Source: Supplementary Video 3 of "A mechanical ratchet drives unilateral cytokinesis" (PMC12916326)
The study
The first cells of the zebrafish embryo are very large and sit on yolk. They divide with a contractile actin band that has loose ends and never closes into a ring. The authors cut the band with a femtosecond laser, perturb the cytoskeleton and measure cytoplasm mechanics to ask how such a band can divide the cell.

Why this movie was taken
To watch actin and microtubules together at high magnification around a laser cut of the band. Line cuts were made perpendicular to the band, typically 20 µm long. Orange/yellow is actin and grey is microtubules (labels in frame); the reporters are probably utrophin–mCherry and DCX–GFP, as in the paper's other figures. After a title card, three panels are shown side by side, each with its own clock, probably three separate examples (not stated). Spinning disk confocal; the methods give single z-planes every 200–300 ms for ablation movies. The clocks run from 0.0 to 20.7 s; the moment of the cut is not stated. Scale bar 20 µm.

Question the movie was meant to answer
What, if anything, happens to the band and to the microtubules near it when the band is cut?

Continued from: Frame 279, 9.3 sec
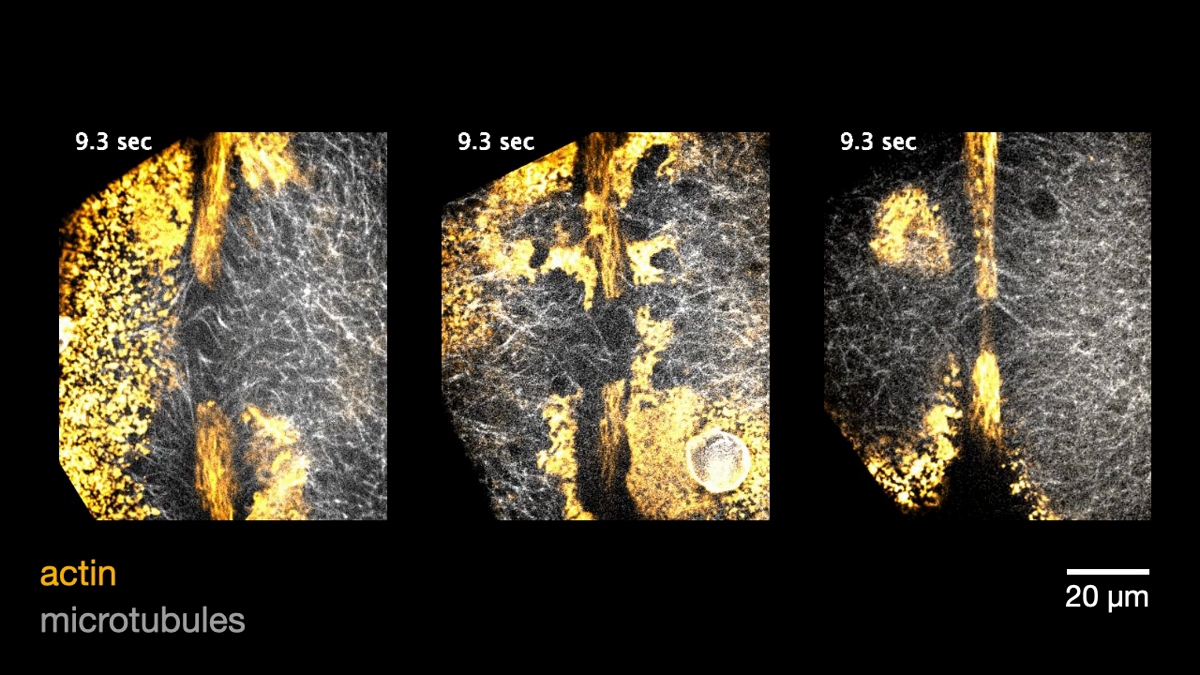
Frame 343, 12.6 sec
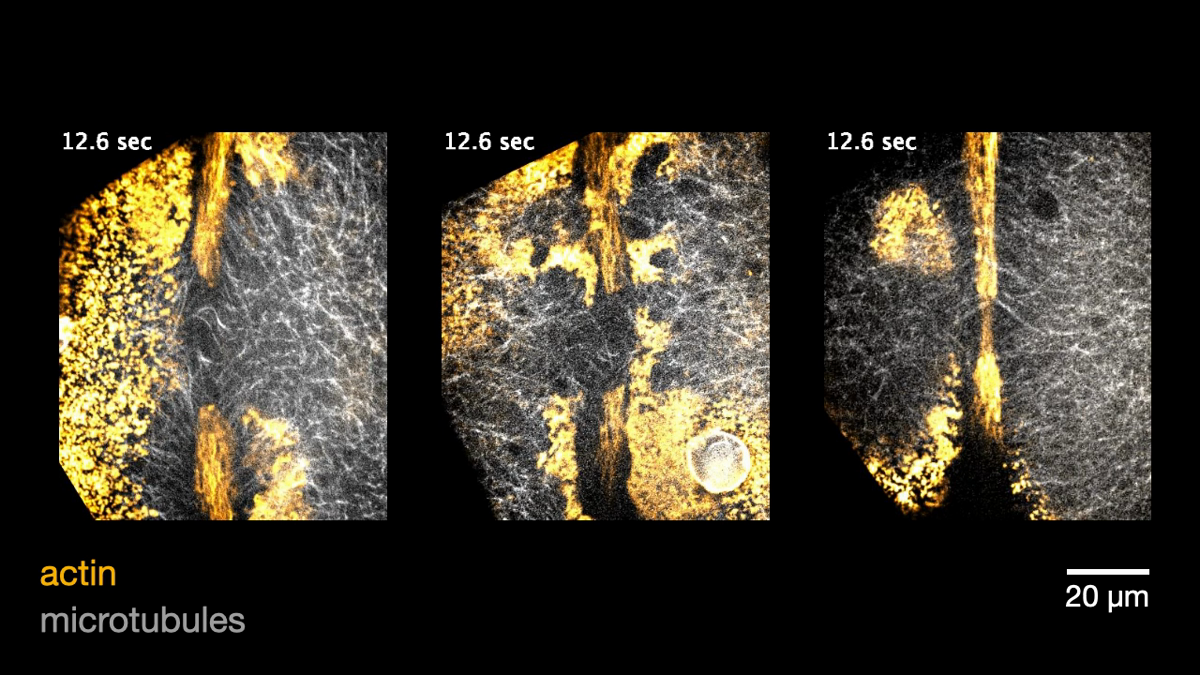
The severed bands are close to the end of their relaxation in the first example but still creeping in the second, and in the third actin now bridges the cut. The first gap widens by about 2 µm, to 31 µm, and the second by about 3 µm, to 24 µm, still opening at just under 1 µm/s. The continued slowing suggests that remaining tension is approaching a balance with resistance along the segments, although tension dissipating through filament turnover would look similar.

In the third example, the actin strand strengthens steadily until it joins both ends at roughly half the band's width. New assembly or recruitment is one explanation. The nearby cortical patch and microtubules stay equally sharp, so the whole field has not refocused. Yet the segment that had dimmed has regained its full signal over the same seconds, so a local tilt of the band back into focus may contribute. The ends stay the same distance apart, so actin is filling the gap rather than pulling it shut. The other, wider gaps remain without visible actin; the third cut may have spared some filaments that template repair.

Microtubules keep their bowed and tent-like layouts, so the splay has not sprung back, even where actin has returned.

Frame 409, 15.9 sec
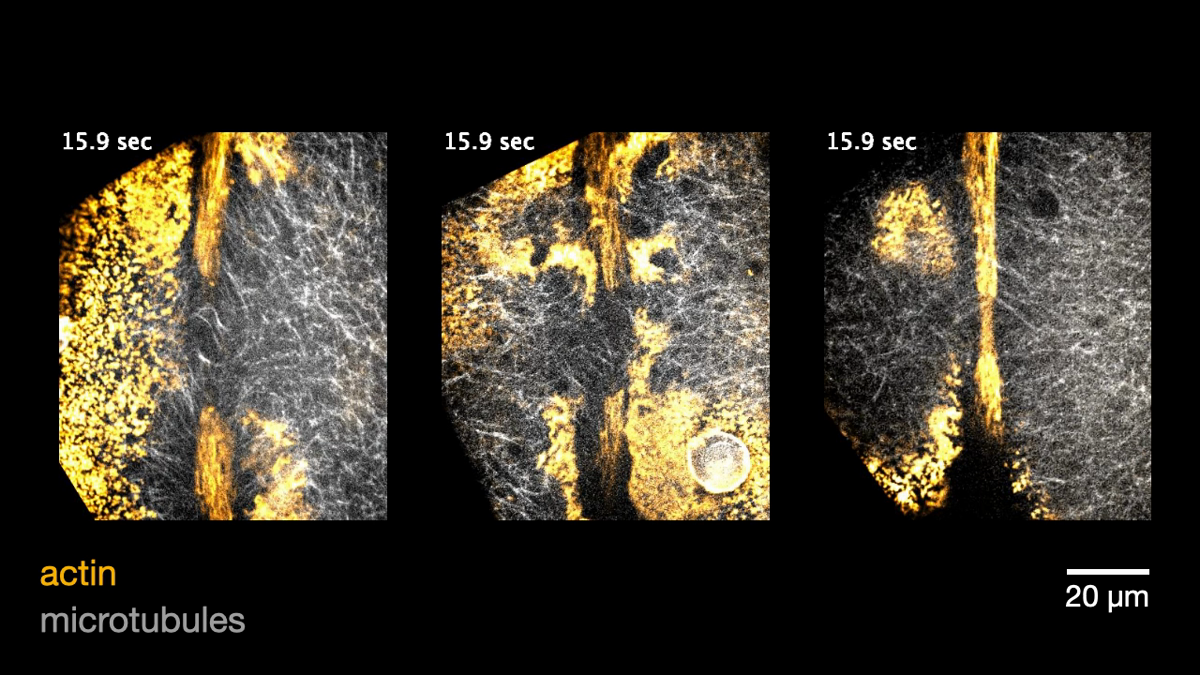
The severed bands are slowing toward rest, while the third example keeps rebuilding actin across its cut. The first gap widens by less than 1 µm, to about 32 µm, and the second by another 1.5 to 2 µm, to about 25 to 26 µm. In the first example recoil had slowed to a crawl while its gap was still empty, so a repaired bridge is not needed to halt retraction. That fits resistance along the band's sides, although loss of tension by filament turnover would also fit. Very faint actin now begins to extend from both old ends into the first gap, the earliest hint of refilling there.

In the third example, the bridge brightens and broadens to about 60% of the band's width, while the old ends stay about 13 µm apart. It more than doubles in signal while the neighbouring segments change far less, so actin is now accumulating beyond what a return to focus would explain. There is no measurable contraction drawing the ends together, and whether the bridge carries tension cannot be told.

The microtubules largely keep their tent-like and bowed arrangement. Individual filaments in the first gap shift or change brightness, but the mesh does not return to its original layout, so restored actin continuity has not reversed the splay.

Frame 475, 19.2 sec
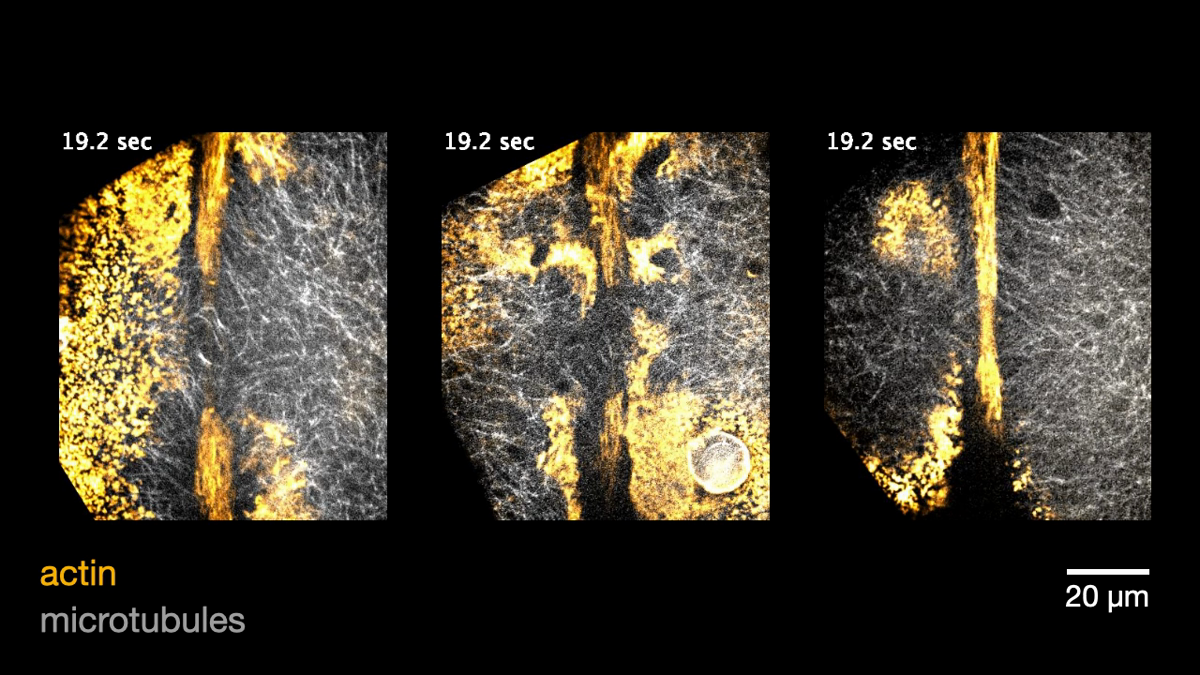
The severed bands are nearly at rest, while actin rebuilding continues in the third example and is now evident in the first. The first gap between old ends is about 33 µm. The second opens by only about 1 µm more, to 26 to 27 µm, so slow creep remains there rather than a complete stop.

In the third example, the bridge becomes denser and more continuous with both old ends, at about two-thirds of the band's width and still dimmer than the band. Both old ends have shifted slightly in the same direction, but the distance between them has not changed, so repair still proceeds by adding actin in place. If the bridge bears tension, resistance along the segments must be balancing it.

In the first example, faint actin tapers into the gap from both ends along the line of the old band, though the middle is not yet clearly spanned. Refilling has therefore begun across a wider break too, roughly ten seconds later than in the third. The second gap still has none along the band's line.

Microtubules keep their bowed and tent-like layouts, so the displaced cytoplasm shows no visible elastic return over these seconds.

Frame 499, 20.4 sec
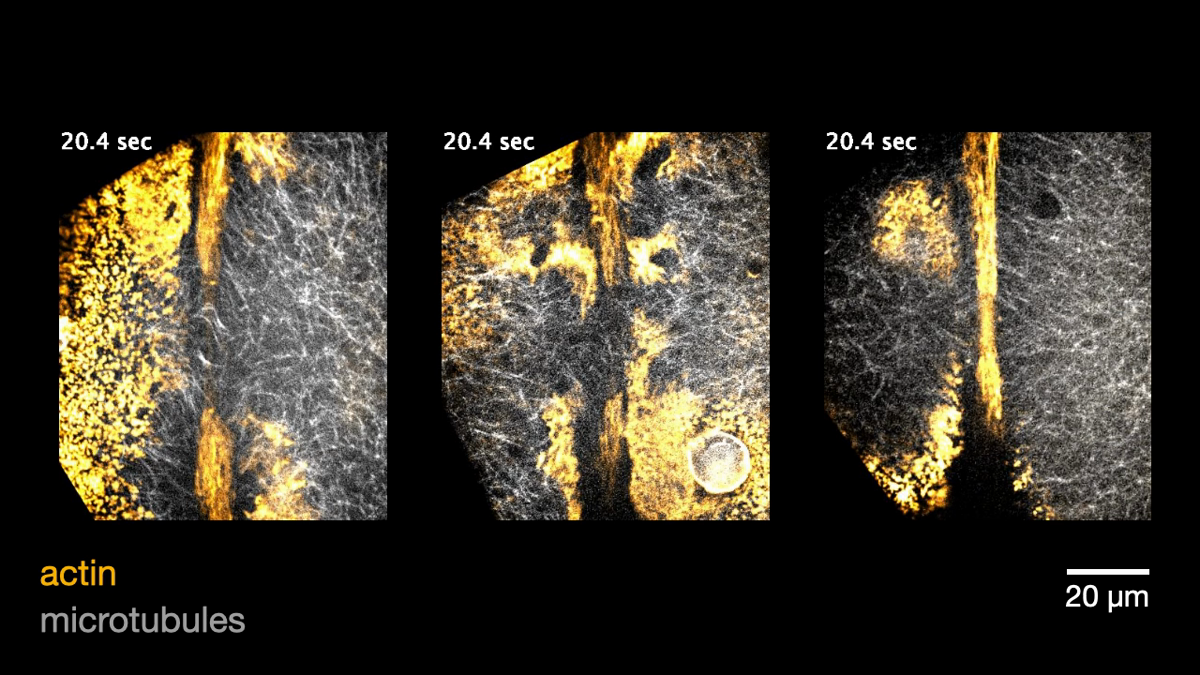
The severed bands barely move now, and actin is filling the cut in both the third and the first examples. The old ends stay about 33 µm apart in the first and about 27 µm in the second, with any further change within measurement uncertainty.

In the third, the bridge becomes slightly brighter and more even, but a faint step where it meets one old end still separates the filling from the old band. The ends remain about 13 µm apart, so actin continuity has returned without visible shortening. In the first example, the actin advancing from the two ends has strengthened and now forms a very faint, thin strand almost right across the gap. It carries only a small fraction of the band's signal and is weakest in the middle. It follows the line of the old band, as expected if actin is assembling or being recruited where the furrow still is.

Microtubules stay bowed around the first gap and tent-like in the third. I should qualify my point about elastic return: because the band ends remain displaced, an elastic cytoplasm coupled to them could also stay splayed. The lasting splay therefore supports coupling but cannot separate elastic from viscous behaviour.

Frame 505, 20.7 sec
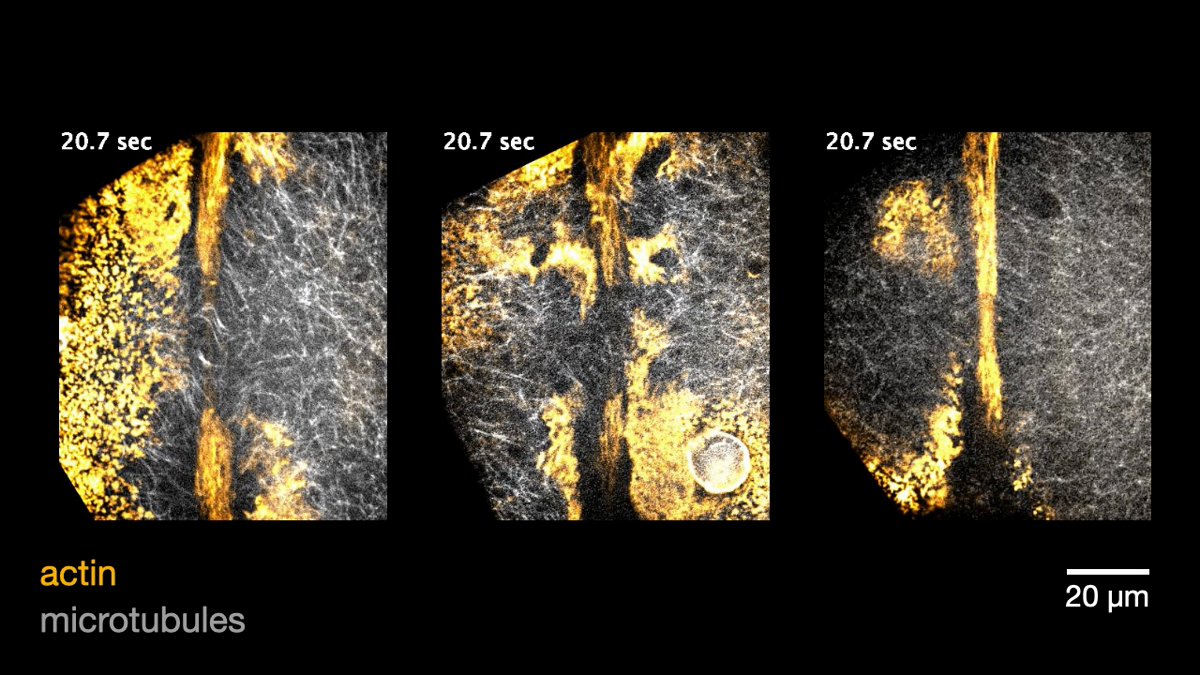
The severed bands hold their positions over this last 0.3 s: the second gap stays empty, the first carries only a very faint strand, the third keeps its actin bridge, and microtubules remain bowed around the first cut. In the third example the microtubules look hazier, but a diffuse haze also appears in the formerly dark zone below the band, so this is probably a noisier or slightly defocused image rather than depolymerisation.

Taken together, the cut released tension that the band carried along its length. Retraction slowed over many seconds, and in the first two examples actin farther from the cut moved less than actin beside it. Resistance spread along the segments, from elastic anchorage, viscous drag or both, explains this best. The splay, clearest in the first and third examples, suggests that the microtubule-rich cytoplasm is part of that coupling. In the third, the gap had almost stopped widening before more than a trace of actin returned, so repair probably did not stop it. The movie cannot show whether microtubules bear the load or are merely carried along; removing them would test that.

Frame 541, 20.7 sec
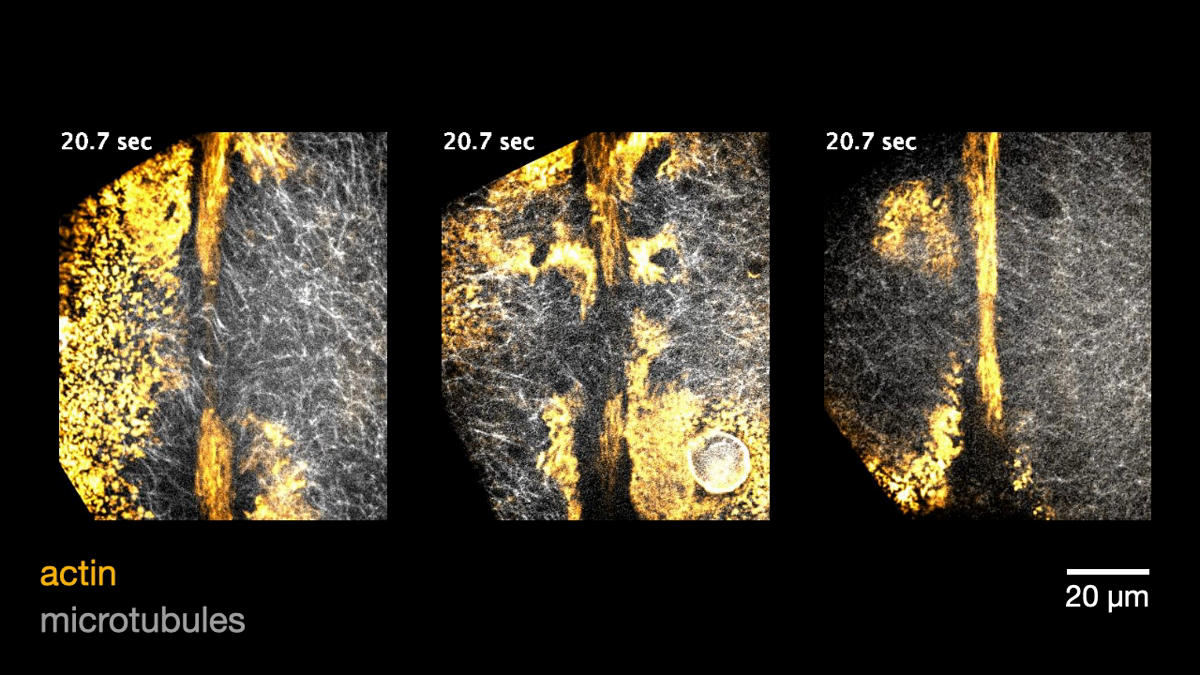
The cells show no further change because the clock stays at 20.7 s and the last image is simply held, so this stillness adds nothing to the evidence that the cut bands have reached mechanical balance.

The final state shows the same injury at different stages of refilling. In the third example, actin again links the cut ends through a bridge narrower and slightly dimmer than the old band, with a visible step at one junction, so continuity has returned but the original density has not. In the first, only a very faint thin strand follows the old band's line across a gap more than twice as wide. The second gap shows no actin along that line. Wider gaps may take longer to fill, or fewer filaments may have survived to seed repair. Without a myosin marker, the movie cannot say whether the new actin is contractile, or whether the open gaps would later close.

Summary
The dividing zebrafish cell carries tension in an open actin band embedded in cortex and microtubule-rich cytoplasm. Until 0.9 s the bands are intact and still. The cuts become visible between about 1.5 and 2.1 s, while the field shifts and exposures are blended. The ends retract, opening gaps of about 25, 16 and 12 µm by 6.0 s and 29, 21 and 13 µm by 9.3 s. The third then stays near 13 µm, while the first creeps to about 33 µm and the second to about 27 µm by 20.4 s. In the first two, actin beside the cut moves farther than actin 20 µm away, so resistance is probably spread along the segments.

Microtubules bow around the first gap. In the third they start nearly perpendicular to the band, as described for early zebrafish furrows [PMC2686166], and tilt toward the ends by about 15° at 6.0 s and 25 to 30° from 9.3 s, without returning. In the third, actin appears between the ends from about 7.5 to 8 s, bridges them by 12.6 s and thickens without drawing them together. In the first, very faint actin grows in from both ends after about 14 s and almost spans the gap by 20.4 s. The second shows none.

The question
The movie answers it in large part. The cut band recoils and slows toward rest: compare 0.9, 6.0 and 15.9 s. The band was therefore under tension. The slowing and the fading displacement favour resistance from the surroundings, although they do not separate elastic anchorage from viscous drag, and filament turnover could contribute. Nearby microtubules splay as the ends retract, best seen at 6.0 s in the first example and 9.3 s in the third; the second is less clear. This supports mechanical coupling. The image shift at the cut hides the first movements, and flow or a tilting surface could move microtubules too. Whether microtubules bear load remains unanswered.

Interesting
First, actin refills the third cut within about 11 s while the old ends stay apart, and begins to refill the first. A band cut in the paper's Supplementary Video 2 also regains actin in its gap over similar seconds, so refilling is not peculiar to one cell. In the third example, one segment dims after the cut and recovers by 12.6 s, so a return to focus may explain part of the early bridge, but the bridge keeps brightening afterwards. The third gap had stopped widening before much actin returned, so repair is unlikely to have halted recoil. Varying cut length, imaging myosin in volumes, blocking formins and cutting the bridge again would test how repair works.

Second, in the first example the cortical patch beside the band moves about 2 µm while the nearby end retracts about 5 µm by 6.0 s, and about 4 against 9 µm by the end. The band may slide past neighbouring cortex and be held more by cytoplasm. The paper's Supplementary Video 2 is captioned as showing that the cortex does not react to a band cut, which agrees with loose coupling. Confidence is moderate, because patch and band may lie at different depths. Fast volumetric imaging and cortical cuts parallel to the band would help.

Third, microtubules that cross the first gap as straight oblique filaments at 2.7 s are bent by 6.0 s, and bright curved ones persist to 20.7 s. They could be bent by the retreating ends, bundled or newly grown, perhaps guiding returning actin. Confidence is low, since focus could reveal them. Tracking growing tips with EB3 and repeating cuts after microtubule depolymerisation would distinguish these.

